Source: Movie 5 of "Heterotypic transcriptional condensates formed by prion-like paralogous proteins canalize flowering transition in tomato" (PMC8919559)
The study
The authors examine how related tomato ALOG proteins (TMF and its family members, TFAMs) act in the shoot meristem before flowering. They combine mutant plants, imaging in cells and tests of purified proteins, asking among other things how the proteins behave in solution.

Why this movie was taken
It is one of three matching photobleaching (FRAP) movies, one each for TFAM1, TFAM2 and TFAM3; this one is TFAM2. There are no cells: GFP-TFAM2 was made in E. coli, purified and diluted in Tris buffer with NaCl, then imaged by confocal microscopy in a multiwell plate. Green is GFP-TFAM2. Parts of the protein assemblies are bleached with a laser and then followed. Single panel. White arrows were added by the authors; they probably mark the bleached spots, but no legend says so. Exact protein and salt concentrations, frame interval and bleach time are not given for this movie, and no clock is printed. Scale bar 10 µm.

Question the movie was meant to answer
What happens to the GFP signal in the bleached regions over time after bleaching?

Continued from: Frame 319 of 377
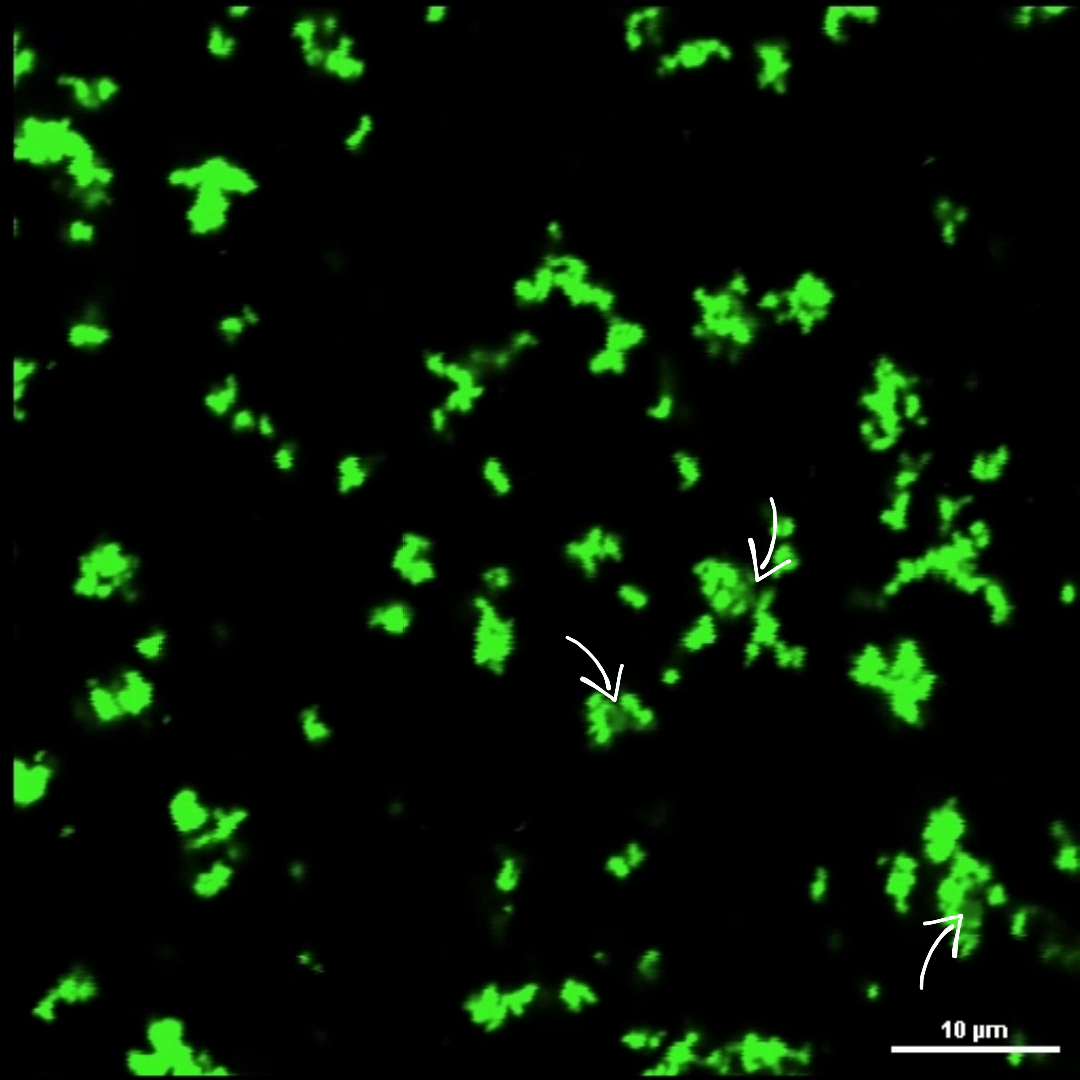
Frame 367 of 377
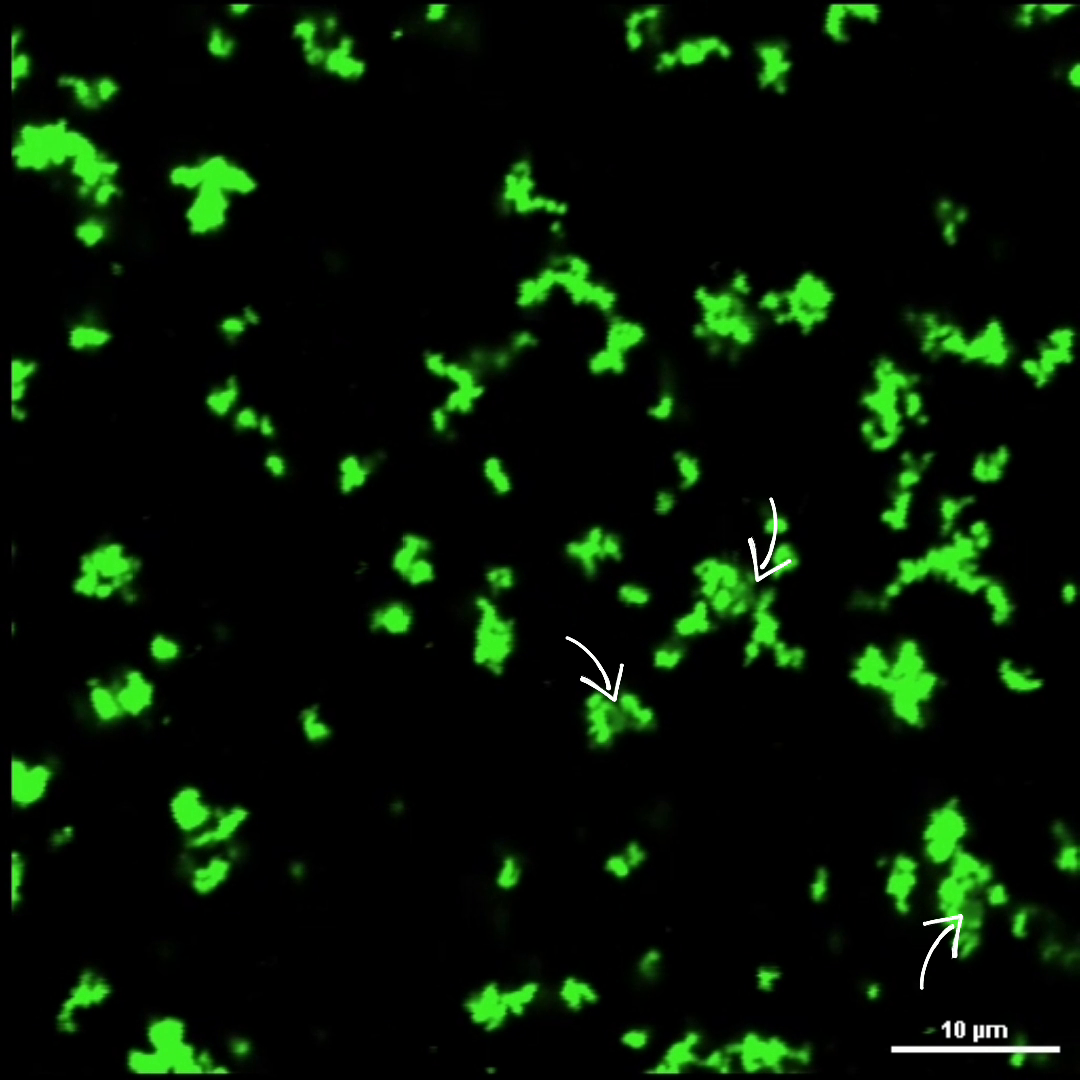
TFAM2 exchange has nearly reached a plateau: between frames 319 and 367 the three bleached regions gain at most a point or two, standing at about 35 to 40% of the lost signal, with the same bordering lobes. With only ten frames left, the answer is a partial recovery, fast at first and then slow, as expected for a mobile fraction within a longer-lived network. The unknown frame interval still prevents a turnover rate, and FRAP cannot identify the bonds responsible.

The cluster below the uppermost bleached assembly tilts by frame 335, then keeps nearly that pose through 367, making adhesion more likely than simple resting. The two bodies keep distinct outlines, so they have not coalesced. The mushroom-like cluster also keeps its outline, supporting firm anchoring.

Large clusters still arrive: faint pieces above the arched chain and at the upper right at frame 351 become brighter, more continuous bodies by 359 and are still there at 367. They probably settled or tilted into focus, though lasting attachment is not yet established.

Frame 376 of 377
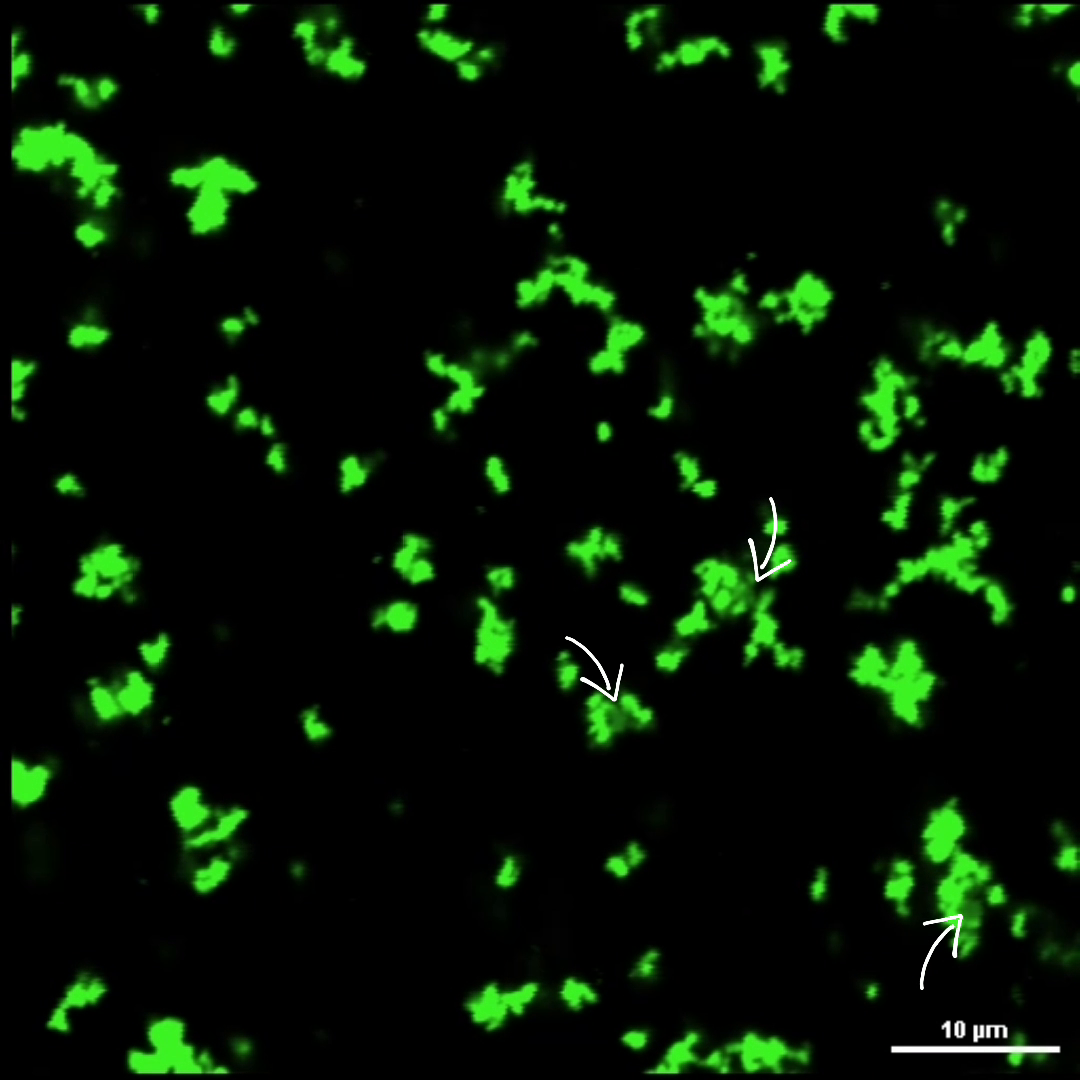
TFAM2 reaches the end of the recording with a partial recovery: the three bleached regions regain about 35 to 40% of the displayed signal lost, little changed since frame 367, with the same bordering lobes. They were almost black just after bleaching, so some bleached molecules have probably been exchanged for fluorescent ones, while a large share is bound or very slow. These assemblies behave as a dynamic gel rather than a freely mixing liquid or a fully frozen solid. That describes purified GFP-TFAM2 in buffer; the movie cannot show how mobile it is in meristem nuclei. A small cluster drifts toward the middle site by frame 376 without changing its gap.

Whole clusters remain mobile. The body above the arched chain keeps its pose, supporting attachment. At the upper right, one arm of the recent arrival brightens until frame 371 and fades by 376 while its main body stays, so it is probably held at only part of its length. Its neighbour pivots closer without merging. A small crescent-shaped cluster tumbles and leaves by 373, showing that free material persists to the end.

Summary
Purified GFP-TFAM2 assembles in plain salt buffer, without other plant components, into branched clusters of small lobes that stick together without rounding up; the authors' legends call them phase-separated filaments. The clusters are intact at frame 1, and by frame 2 the laser has bleached a spot in three of them, leaving it almost black. The gaps then refill in part, quickly over the first few dozen frames and slowly afterwards, while the bordering lobes keep their shapes. Some TFAM2 therefore probably exchanges, while a large share stays bound or very slow.

Whole clusters also drift and tumble through the focal plane, and many come to rest, probably on the well bottom: a lobed body by frame 127, the arched chain by 150 and the mushroom-like cluster after about 303. The field is therefore much more crowded at frame 376 than at frame 1, more likely through settling than new assembly. Neighbours that come close keep separate lobes. TFAM2 here behaves as a sticky, dynamic gel: protein can turn over inside a lasting architecture. No clock is shown, so rates are unknown.

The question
The GFP signal in all three bleached regions recovers partly. Of the displayed signal lost, about 20% is back by frame 43, 30% by 95, 33% by 143 and 35 to 40% by 376; half of the final gain comes within about the first 25 to 37 frames. The centre of each gap brightens as much as its edges, with no front moving in from the lobes. Attached clusters stay steady and the sites do not shift, so focal drift does not explain the rise.

The movie answers this clearly for the recorded period, but gives no rate in seconds. If the bright signal is clipped, the true recovered fraction is smaller. Part of the early rise could be GFP reverting from a dark state, a known FRAP artefact [PMC4169462]. The movie cannot identify the bonds or show how TFAM2 behaves in meristem cells.

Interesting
1. The gaps refill evenly rather than from the rim. Exchange between a condensate and its surroundings can be limited by the dilute pool, internal mixing or the interface [PMC11424094]; here entry from solution or from above and below is plausible. Confidence is moderate for even filling, low for the route. Bleaching whole clusters against half clusters, with three-dimensional imaging, would test it; fixed clusters would control for GFP reversion.

2. In the matching movies, bleached spots in TFAM1 and TFAM3 regain only about 10 to 16% of the displayed loss, against 35 to 40% here, although TFAM3 forms rounder droplets. Round shape and fast exchange may therefore not go together. Confidence is low, because frame intervals and display settings are unknown and the recordings differ in length. FRAP of all three at matched concentration, age and timing would test it.

3. Some clusters swing in place, such as one near the top edge between frames 223 and 271, as if tethered at one point. This suggests patchy adhesion to the well. Confidence is moderate for tethering, low for its cause. Passivated wells and fast image stacks would separate surface attachment from bonds between clusters.

